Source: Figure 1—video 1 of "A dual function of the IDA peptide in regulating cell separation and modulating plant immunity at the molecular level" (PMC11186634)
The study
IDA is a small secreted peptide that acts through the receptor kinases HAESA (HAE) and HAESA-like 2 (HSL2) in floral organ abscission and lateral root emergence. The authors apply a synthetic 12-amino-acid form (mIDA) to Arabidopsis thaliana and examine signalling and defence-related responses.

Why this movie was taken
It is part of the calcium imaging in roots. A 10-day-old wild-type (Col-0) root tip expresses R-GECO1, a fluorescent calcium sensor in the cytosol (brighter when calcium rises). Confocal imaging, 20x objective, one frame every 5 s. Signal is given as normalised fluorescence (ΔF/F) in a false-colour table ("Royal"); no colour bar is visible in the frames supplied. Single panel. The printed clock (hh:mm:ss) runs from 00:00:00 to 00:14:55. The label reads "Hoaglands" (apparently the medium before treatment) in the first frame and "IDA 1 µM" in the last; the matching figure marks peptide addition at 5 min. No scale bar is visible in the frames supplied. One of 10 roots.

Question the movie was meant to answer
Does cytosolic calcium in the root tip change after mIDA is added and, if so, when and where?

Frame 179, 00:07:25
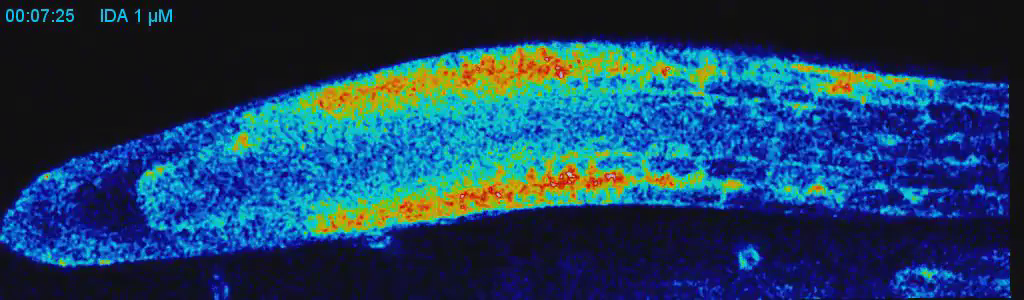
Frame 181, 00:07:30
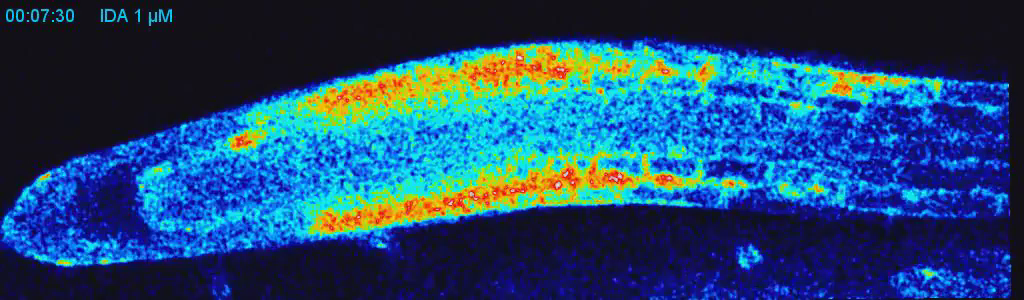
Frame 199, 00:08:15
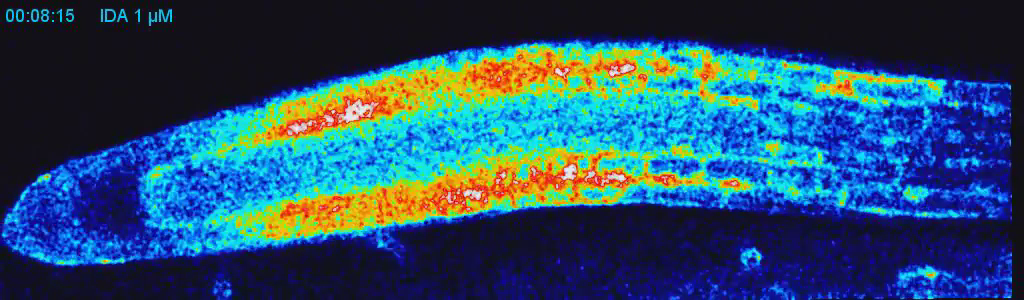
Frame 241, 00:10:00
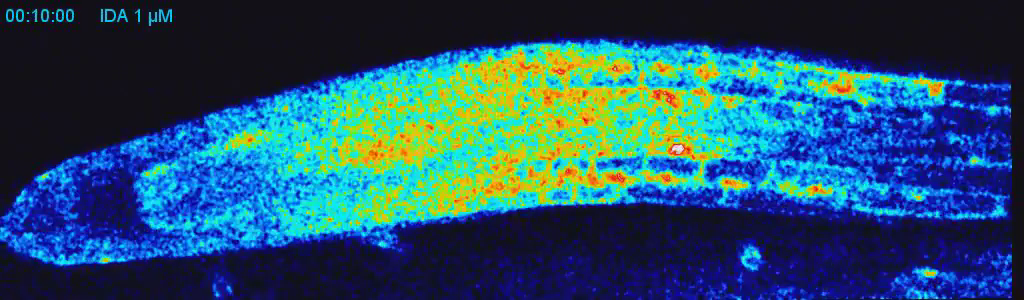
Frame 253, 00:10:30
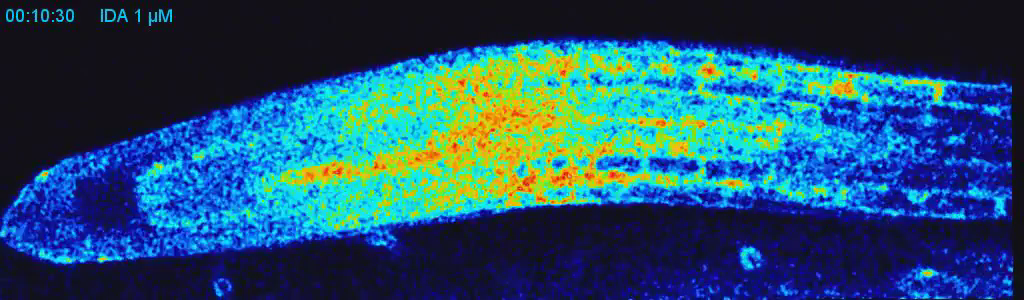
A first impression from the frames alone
Inner cells respond about two minutes after outer cells, as narrow axial streaks. The interior stays dim while both outer flanks peak (7:25 to 8:30), then strengthens from about 9:25. A streak is strong near 10:15, and its tipward part is strong by 10:30 as the first core eases. A rise this large shows that inner cells hold usable sensor, so the earlier dim state was a true delay. Inference: slow peptide entry through walls, relay along end-wall plasmodesmata, or later activation of less sensitive files would all give a delay. Radial soaking alone does not easily explain one narrow file leading.

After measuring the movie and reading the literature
IDA's second calcium wave is the root's core
In the one root filmed after IDA peptide was added, calcium rose first in the outer cell layers and about two minutes later in the central core, and this order accounts for the two humps that the paper plots for this root.

What cannot be tested here comes first: there is one mIDA root movie, and nothing in it follows the peptide, blocks plasmodesmata or removes receptors. The timing is seen; the cause is not.

In that root the outer layers answer first. Epidermis and cortex reach half their rise at about 7.3-7.6 min, some 2.3-2.6 min after addition, and peak near 8.25 min. The core peaks at 10.25 min, when the outside is well down. The lag is about two minutes (median 128 s) in all 14 blocks along the root, and a count of warm pixels agrees.

This changes how the published curve reads. The paper reports two waves and describes them along the root. My whole-root trace reproduces its two humps, and splitting by depth shows that the first is outer tissue and the second is core. The printed heat map averages over depth.

Is it only soaking? All three root movies run from outside in. But with mIDA none of 322 position samples had its main peak between 8.9 and 9.4 min, where a simulated steady front would put some even after blurring. About 0.7-1.0 of the whole lag falls within one-fifteenth of the diameter; in the same root eATP gives 0.3-0.4. Flg22, in another root, gives 0.3-0.55, though 5 of its 14 blocks exceed 0.65 on a side, so that contrast is partial. eATP is also small and was used at 1 mM.

The streak is a band, probably several cells wide, that moves sideways through the tipward core. The sweep is strong in 5 of 14 blocks and weak or absent nearer the shoot. Flanks beside those five blocks are nearly simultaneous, but further tipward the upper flank led by about 45 s, so uneven supply may help. A single leading file and a relay along end walls are not supported.

The best reading, about 60%, is two tissue domains with a slow step between them, by late entry or inward relay. Receptor reporters differ by zone and layer and may contribute. Whole-seedling aequorin also shows two humps, but about five minutes apart, so it is not clear support; the ten root traces vary. The nearest paper I opened finds two calcium peaks and a vascular lag of about 20 s with flg22. What is left as new is the assignment of IDA's two humps to outer tissue and core, in one root. Splitting the other nine recordings by depth would test it.

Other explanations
(a) Slow peptide diffusion plus threshold with no boundary step, about 25%. For: all three root movies go outside in; flank fronts move at about 0.5-0.65 um/s. Against: no main peaks in the gap (0 of 322).
(b) Different receptors by layer and zone, about 30% as a contributor. HAE reporter in epidermis and stele of the elongation zone; HSL2 in root cap, tip and meristem. Untested here.
(c) Oblique section of an even front, about 7%. Against: eATP in the same root is nearly symmetric. The focal plane may have changed in the roughly 22 min between the movies.
(d) Missing sensor, focus change, drift or clipping, about 2%. Against: checks.
(e) Relay along end walls in one leading file, about 10%. Against: the band spans several files and moves sideways, and there are about two early sites.

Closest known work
Nearest: PMC11864193 (opened): flg22 gives two calcium peaks and vascular aequorin lags by about 20 s; an epidermis-to-sieve-element voltage relay is proposed. Same: outer first, vascular later. Differs: flg22, relay studied mainly in leaves, and its two peaks are not assigned to two tissues.
PMC7503278 (opened): GCaMP3 by root cell type with ATP, glutamate, aluminium, salt; layers differ, no peptide.
PMC6943698 (opened): eATP, apical then sub-apical responses.
PMC10286661 (abstract and word search): biphasic eATP signature, axial explanation.
PMC11186634 (source): two waves, axial description.
Left as new: for IDA, in one root, assignment of the two humps to outer tissue and core. Keinath 2015 and Breiden 2021 were not found or read.

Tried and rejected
Drift, duplicated frames, display mapping, missing sensor and oblique section were tested and do not explain the delay. Blur turning a graded front into two groups was simulated and failed. A single leading file was rejected. Claims narrowed: the sideways sweep is strong in only 5 of 14 blocks; the sharp step is clearly distinct from eATP but only partly from flg22; no claim is made for the other nine roots or for the aequorin humps. The early inner shoulder may be light spread. The scale (about 0.69 um per px) is inferred from the figure's distance axis.

